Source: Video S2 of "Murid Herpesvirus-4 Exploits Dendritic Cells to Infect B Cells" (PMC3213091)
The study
The authors follow how Murid Herpesvirus-4 (MuHV-4), a mouse gamma-herpesvirus that persists in B cells, colonizes its host, and examine what part dendritic cells play. Alongside infections of mice, they look at dendritic cells exposed to the virus in culture.

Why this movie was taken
It is the later of two live recordings of mouse dendritic cells, grown from bone marrow with GM-CSF and given virus at 3 p.f.u. per cell; the other was taken at 6 h, this one at 20 h. The virus carries eGFP linked to gM, the product of a late lytic gene, so the signal can come from virus particles taken up or, at late times, from new viral gene expression. Left panel: eGFP fluorescence, shown in grey. Right panel: phase contrast of the same field. Time-lapse confocal microscopy, one image every 8 s for about 7 min. No scale bar or clock; no unexposed cells are shown for comparison.

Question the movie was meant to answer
What are the shape, attachment and movement of dendritic cells 20 h after exposure to the virus, and how do these relate to the eGFP signal?

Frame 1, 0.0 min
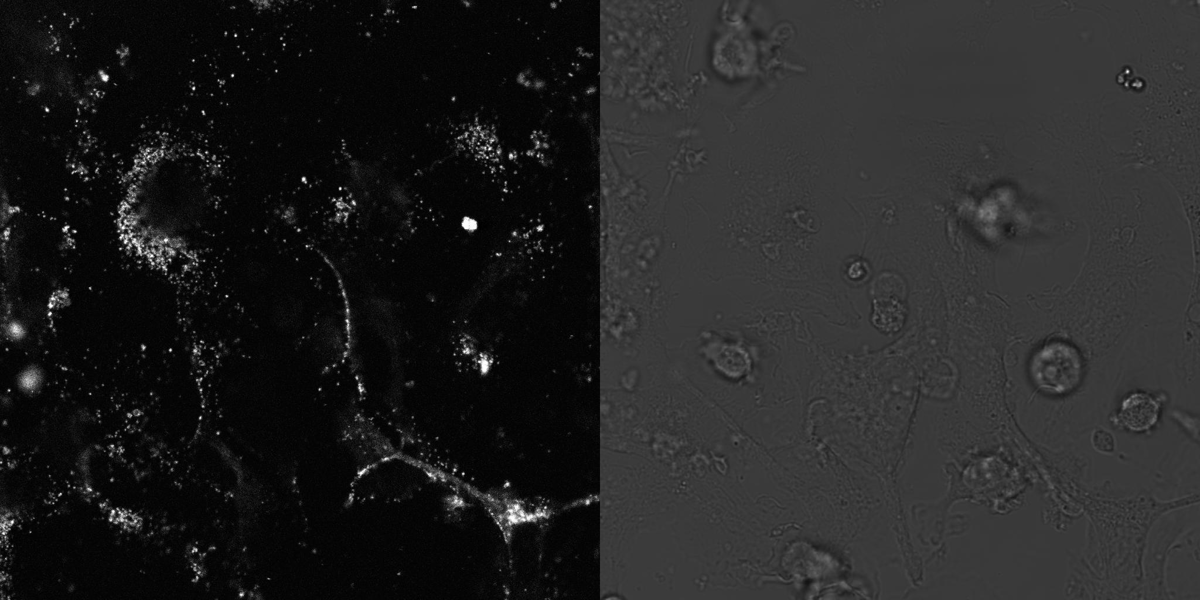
These are mouse dendritic cells grown from bone marrow with GM-CSF, a mixed culture that usually also contains macrophage-like cells. Dendritic cells normally sample by endocytosis, attach loosely, extend and retract veils and dendrites, and migrate to lymphoid tissue. A virus that infects them could exploit that traffic to reach B cells. gM is a multi-spanning envelope glycoprotein, so gM-eGFP marks either incoming virions or, after late lytic expression, newly made protein in secretory and surface membranes. The movie asks how cell shape, adhesion and motility relate to that signal.

At 20 h, many cells are very flat and spread, barely visible in phase contrast, and some send out long, branched processes. Rounded, refractile cells sit among them, and several show little gM-eGFP, so rounding and signal do not simply go together. One spread cell packs puncta in a crescent around a dark area, probably its nucleus. Other puncta follow thin processes, and a few small rings suggest gM in vesicle membranes. The branched cell carries nearly continuous signal along its processes over a faint haze, which hints at new synthesis, but retained input virus remains possible. A single frame cannot show motility, and without unexposed cells the spreading cannot yet be attributed to virus.

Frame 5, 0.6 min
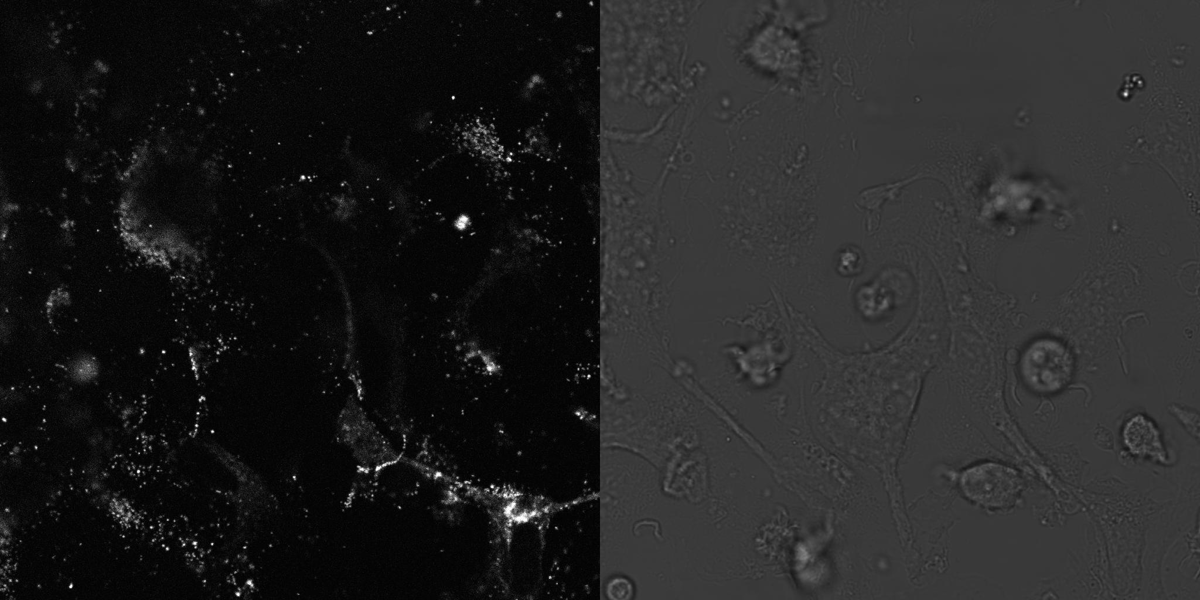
The culture splits into two behaviours: the rounded cells remodel their surfaces within seconds, while the spread cells stay anchored. Several rounded cells extend and withdraw folds and thin projections, one smooths into an oval, and the uppermost shifts by roughly a cell width in about half a minute. Such rapid change suggests actin-driven veils on weakly adherent cells, although currents may add to the displacement. The flat cells keep their positions and long processes, implying firmer substrate attachment.

Most visible gM-eGFP belongs to these anchored cells, with little in most rounded ones, but this association does not show that virus caused the spreading. The branched cell's short side process changes its curve, perhaps pushed by the rounded cell beside it.

The perinuclear puncta blur and dim as the flat cells sharpen in phase contrast, so a focus shift is likelier than gM loss. Because blurred puncta also create haze, the earlier haze is weaker evidence for new synthesis.

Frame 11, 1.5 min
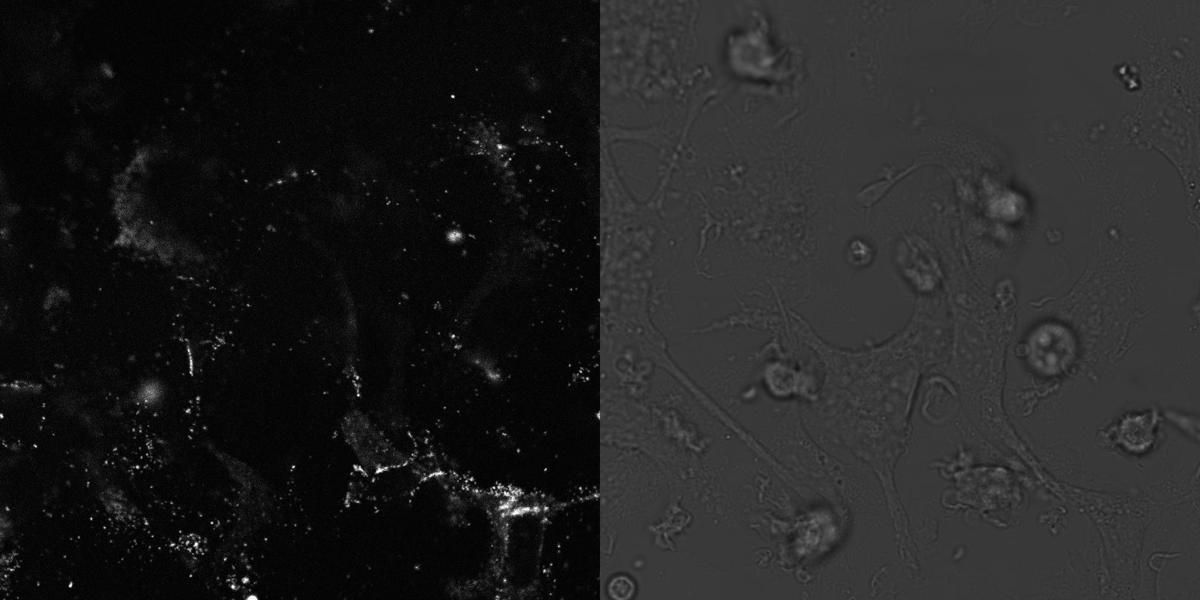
The gM-eGFP-bearing spread cells are not quiescent: they hold their footing while parts of their surface move. Curved folds appear over the cell with the perinuclear crescent at about 0.9 min and change shape within seconds, probably actin-driven dorsal ruffles, though a loose cell's veil lying on top is possible. The earlier split between active rounded cells and static spread ones was therefore too sharp.

The smooth oval cell beside the branched cell breaks into ruffles from about 1.2 min, so its smoothing was one phase of a cycle. The branched cell's nearby side process is displaced again, which fits pushing by this neighbour.

A small gM-eGFP-positive body drifts roughly one loose-cell width and arrives beside a ruffling rounded cell by 1.2 min. It could be a virus-laden cell fragment, but contact is not uptake.

The perinuclear puncta blur, sharpen and blur again within seconds, supporting focus changes over a stable gM pool. Nothing yet separates new synthesis from retained virus.

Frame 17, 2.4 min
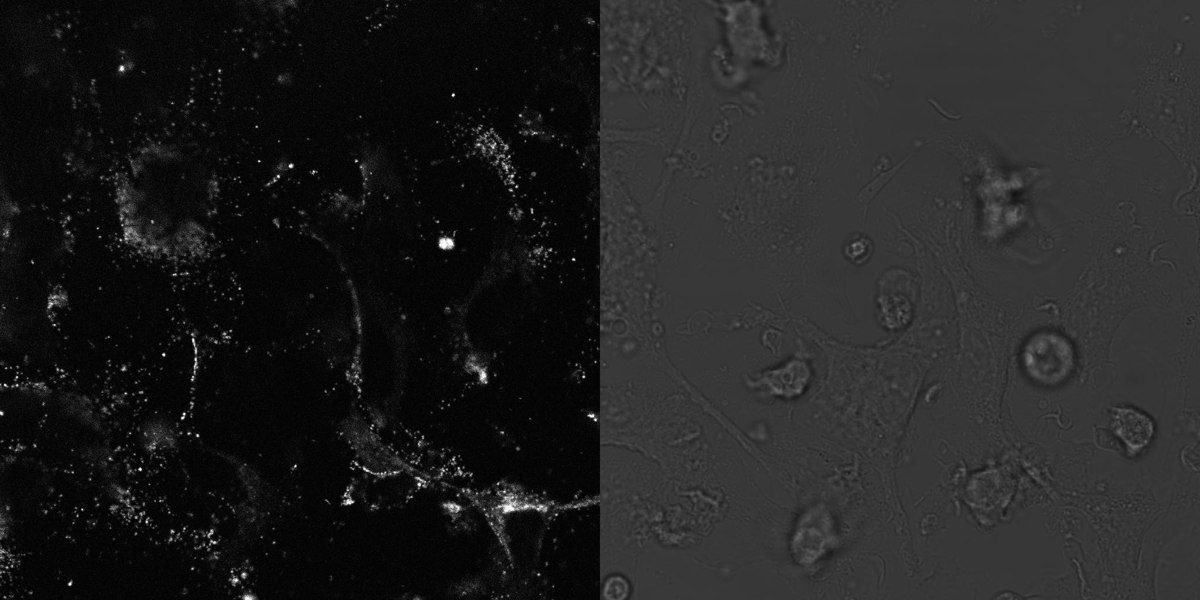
The loose cells keep cycling their surface protrusions without settling. The cell beside the branched cell draws in most of its ruffles and is compact by about 2.1 min, with small points at 2.4 min. This supports a repeating cycle, probably of actin assembly and retraction. The cell over the edge of the large spread cell draws into a sharp wedge, then blunts again, while a smooth, round neighbour stays inert, so not all rounded cells are active.

The gM-eGFP-positive body stays separate from the ruffling cell and lies slightly farther from it at 2.4 min: the contact has not led to visible uptake.

In the anchored cells, gM puncta fade until 2.1 min and return sharply in the same places, as a focus change would produce. Puncta now surround most of the dark, probably nuclear area, so the earlier "crescent" was partly one optical slice. Such clustering fits endosomes or lysosomes holding virus, or Golgi-linked new gM, and does not decide between them.

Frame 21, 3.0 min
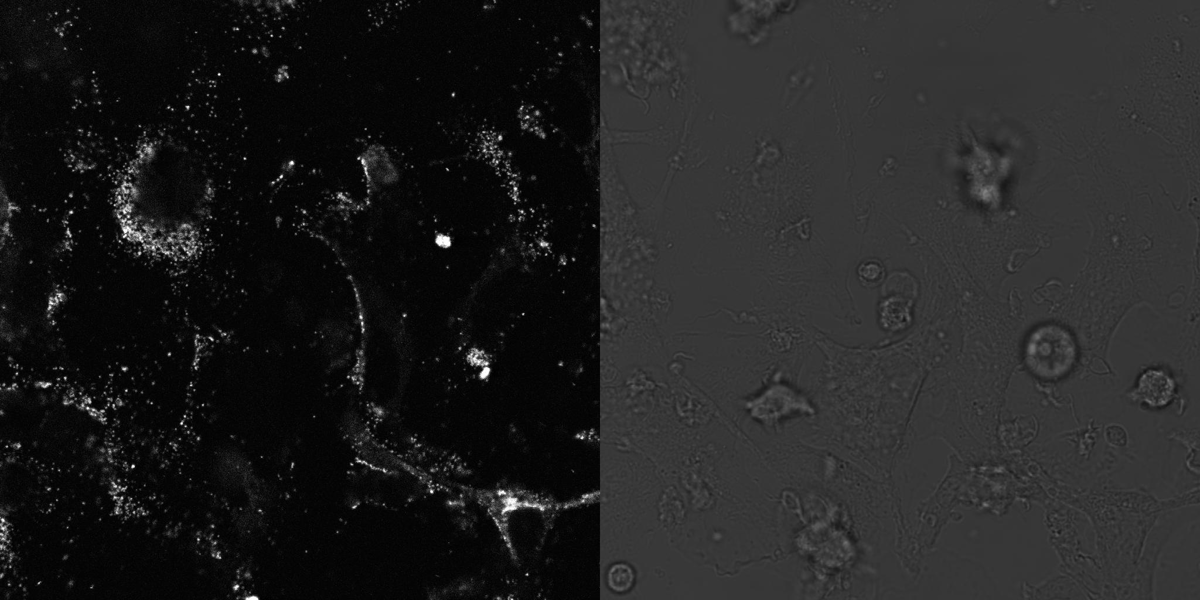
One loose cell starts to settle: the neighbour of the branched cell, rounded and refractile until 2.4 min, throws out folds at 2.5 min, draws out sideways at 2.7 min, and by 3.0 min is a low, granular sheet with a tongue reaching toward the large spread cell. Other loose cells stay refractile in the same frames, so this is flattening rather than a focus shift. gM-eGFP puncta already marked its margin before it flattened, so a loose cell can carry signal at its base.

The other loose cells keep cycling out of step. The cell among the lower spread cells rounds to a smooth body at 2.5 min, then throws out broad folds by 2.8 to 3.0 min; the edge cell compacts by 2.7 min, then extends points. The uppermost loose cell slides almost out of view, so its attachment is weak. The smooth round neighbour stays inert.

The drifting gM-eGFP body sharpens below the edge cell by 2.7 min and loses its signal at 2.8 min, but phase contrast still shows it moving on: it left the optical slice and was not taken up.

In better focus, the perinuclear pool resolves into crowded, separate puncta, favouring vesicles or virions over a continuous membrane sheet. New synthesis remains unproven.

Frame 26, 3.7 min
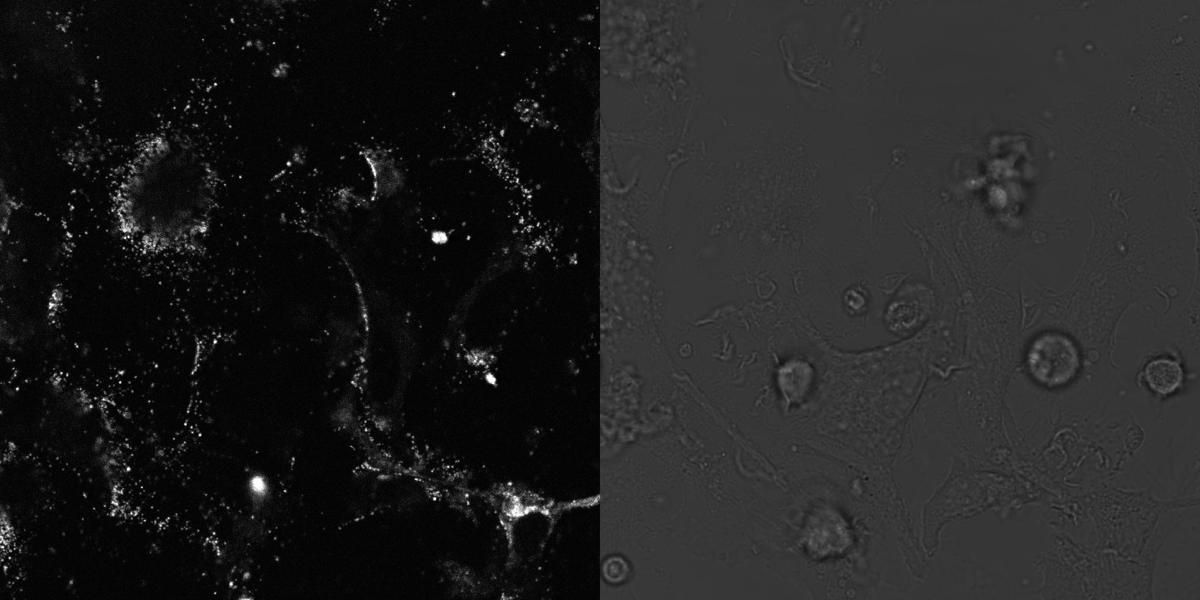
The flattening cell completes its change of state. By 3.7 min the former loose neighbour of the branched cell is a thin sheet about twice its earlier width, with a smooth, concave free edge running to the large spread cell's tail and gM-eGFP puncta strung along it. A smooth edge held between two anchor points suggests new adhesion under tension, so loose and spread forms are not two fixed cell types.

The other loose cells finish another protrusion cycle. The edge cell loses its wedge, ruffles, and is compact with short points by 3.7 min. The lower cell swells into broad rounded folds at 3.3 to 3.4 min, then draws most of them in by 3.6 min.

The gM-eGFP body that dimmed at 2.8 min sharpens beside that lower cell by 3.3 min, blurs, then sharpens again. It jitters at the cell's margin, as a floating or loosely tethered particle would, with no visible engulfment.

Beneath the loose cell now uppermost, a gM-lined spread-cell edge moves slowly outward from the gap it borders, keeping the same bow. The perinuclear puncta form a fuller ring again, fitting a focus change rather than transport or synthesis.

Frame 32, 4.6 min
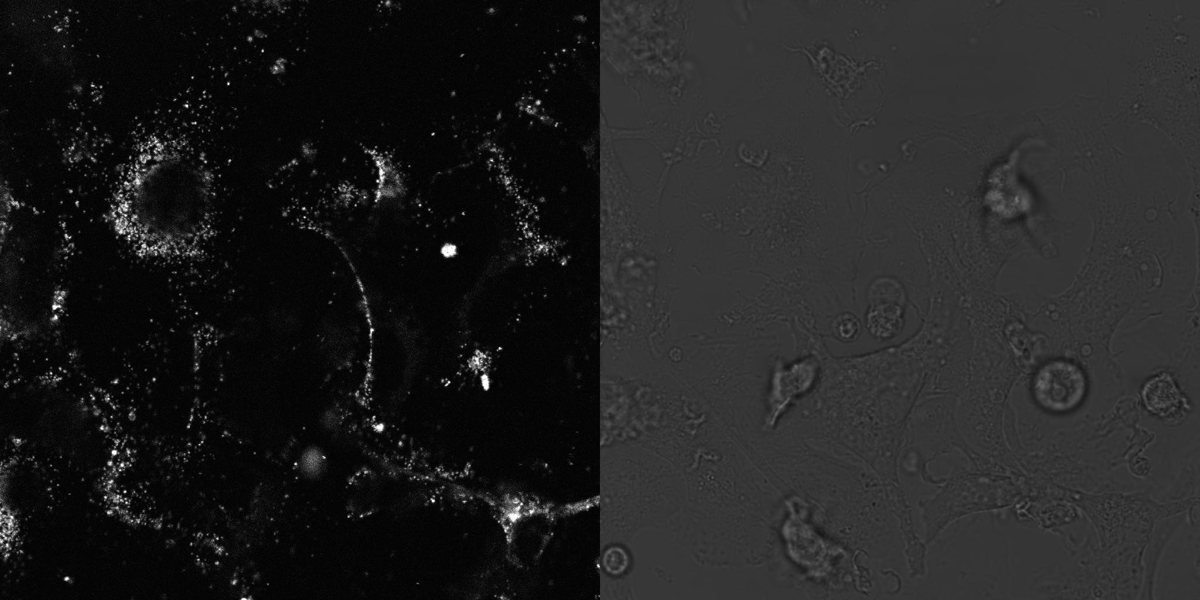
The spread cells keep their footprint while actin-like ruffles flare and fade over their surfaces. A thin crescent becomes a lacy patch by 4.0 min, folds over another cell are lost, and new folds appear beside the smooth round cell by 4.3 min. Repetition at separate sites favours dorsal ruffles over loose veils. Such ruffles can feed macropinocytosis, but no uptake is visible here.

The loose cells change from rounded to drawn-out. The edge cell is smooth at 3.9 min, ruffles, then forms a tail by 4.6 min; the lower cell throws out long projections and ends elongated. Neither clearly crawls away, so this looks like probing.

The gM-eGFP body beside the lower cell blurs and moves away, arguing against engulfment and weakening the tethering idea. Another body pivots in place at a cluster of puncta near the smooth round cell, as if attached.

The perinuclear puncta sharpen in the same place, again fitting focus rather than new gM.

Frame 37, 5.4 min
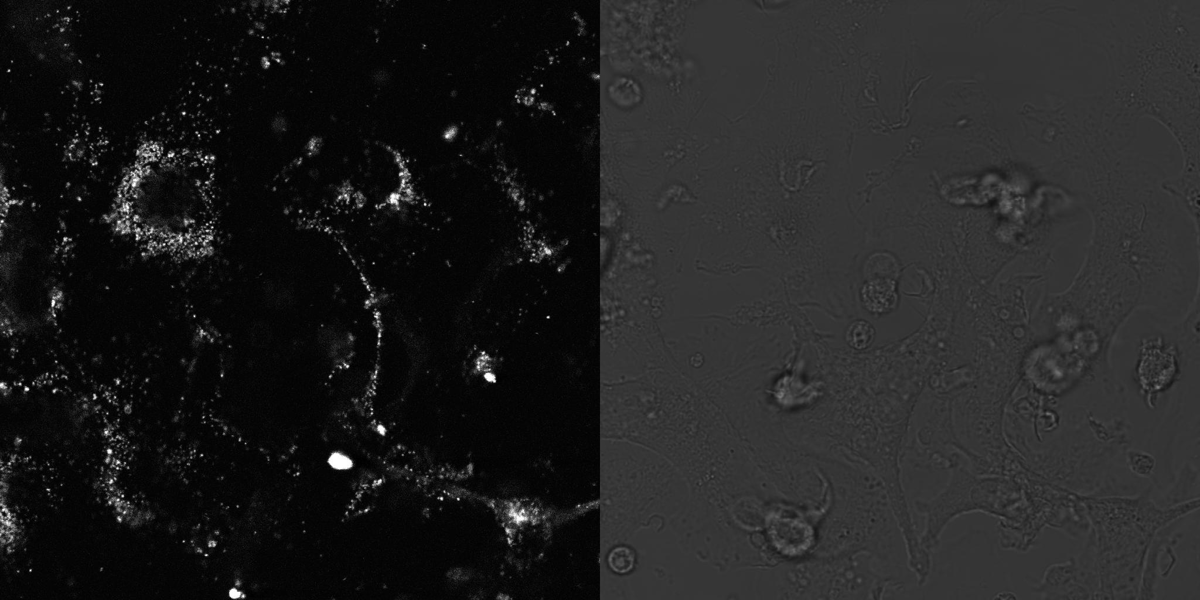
The smooth, round cell fails abruptly. Still circular and refractile at 5.1 min, it loses its dark rim within one frame, at 5.2 min, while bulging into rounded lobes, with bright compact bodies inside. By 5.4 min the lobes stand clear of a paler cell. These look like blebs, in which membrane lifts off the actin cortex under pressure, more than the thin folds of its neighbours. Its right-hand neighbour keeps full contrast, so defocus is unlikely. Losing refractility this fast suggests that the cell is dying and its membrane leaking. The cell shows little gM-eGFP of its own, so nothing ties this to virus.

The other loose cells keep cycling: the edge cell loses its tail by 4.8 min, and the lower cell compacts, then sends out long curved projections.

The gM-lined edge beneath the uppermost cell shifts by nearly half a loose-cell width while that cell stays in place and spreads broad folds, so retraction of the spread cell is likelier than pushing.

A gM-eGFP body that had rested beside the uppermost cell drifts off past it from about 4.8 min, uncaptured, while the one at the puncta cluster still pivots in place. The branched cell's process now looks more beaded, favouring discrete vesicles or virions over continuous membrane label.

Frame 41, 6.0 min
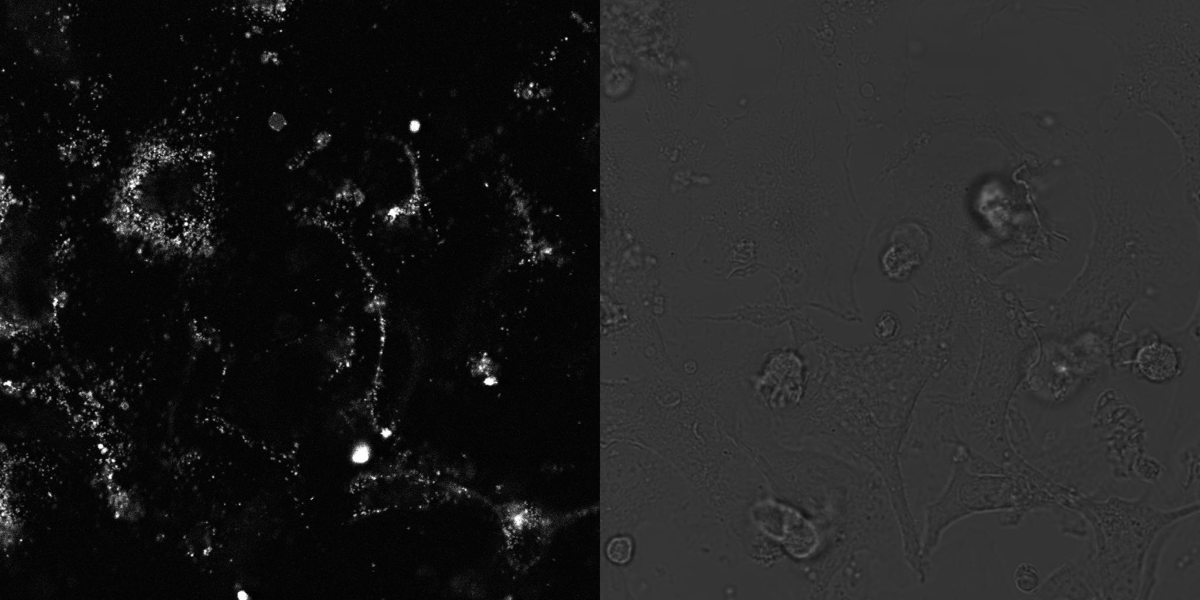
The round cell goes on collapsing rather than protruding. Its lobes run together into a blurred, pale bulge toward its right-hand neighbour, the sharp rim does not return, and by 6.0 min bright compact material sits in a faint body. This fits lytic death better than an actin-driven veil: in other macrophages, swelling, blebs and late nuclear condensation accompany membrane rupture (PMC6294780). The movie carries no viability dye, so the type of death is unknown. The neighbour briefly points thin projections at the bulge.

Elsewhere protrusion keeps alternating with withdrawal. The lower cell draws in its curved projections, smooths, then folds out again into a two-lobed shape. The uppermost cell compacts, trailing a thin strand. The gM-lined edge beneath it keeps moving the same way through this cycle, which argues for steady retraction of the spread cell rather than contact. A lumpy ruffle expands over a spread cell near the dying one.

Free gM-eGFP bodies drift, and one reaches the tip of that edge without visible uptake; the large one beside the branched cell, the same body that passed the lower cell, turns and shifts. A small gM-free gap opens among the perinuclear puncta by 5.7 min, possibly a vacuole, but the pool shows no sustained gain that would indicate new synthesis.

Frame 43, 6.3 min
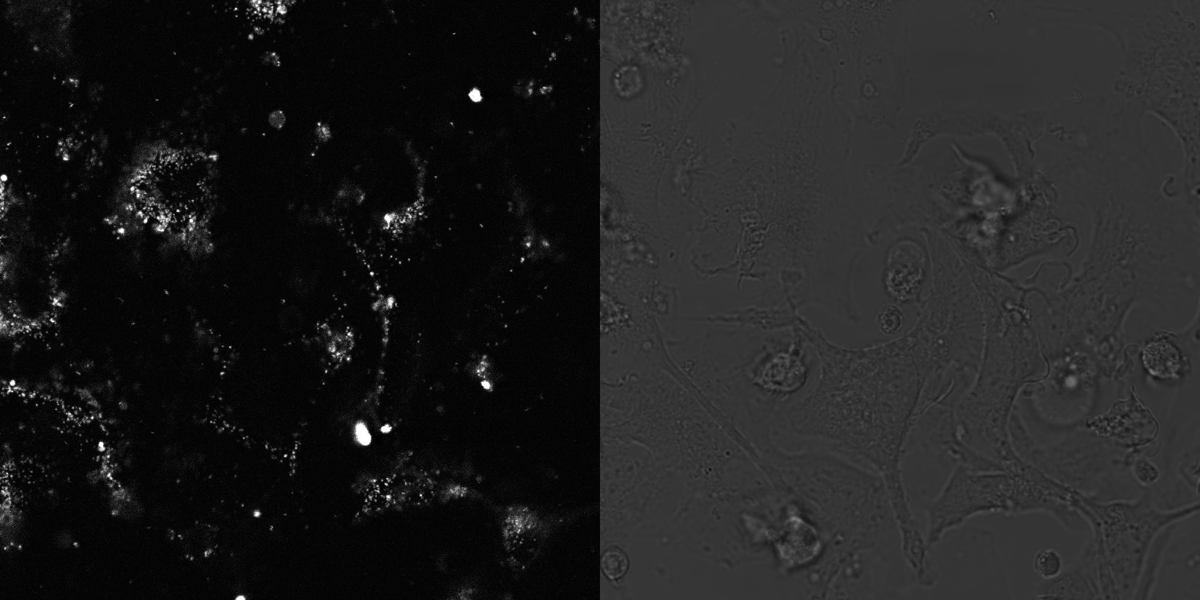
The dying round cell has become a ghost. By 6.3 min it is a pale disc about a quarter wider than the intact cell, without its refractile rim, and holds one bright, compact body with small granules beside it. Its blebs are gone, but the circle is a swollen remnant and not a recovered cell: the body is probably a condensed nucleus, and the pallor suggests that cytoplasm has leaked out. Its neighbour, sharp in the same plane, keeps its granular texture and largely draws back the thin projections that faced it. No gM-eGFP burst marks the event.

The other loose cells stay out of step: the edge cell compacts to short points, the lower cell rounds and folds out again, and the uppermost cell opens into long, thin veils while staying in place. A lacy ruffle expands beside the ghost.

The free gM-eGFP body is gone from the edge tip by 6.1 min, and a similar one, perhaps the same, lies farther off by 6.3 min, so contact gave no visible capture. The large body turns but remains outside the nearby process. That process dims and separates into puncta as another cluster sharpens, which suggests a new optical slice through discrete vesicles or virions rather than gM transport or synthesis.

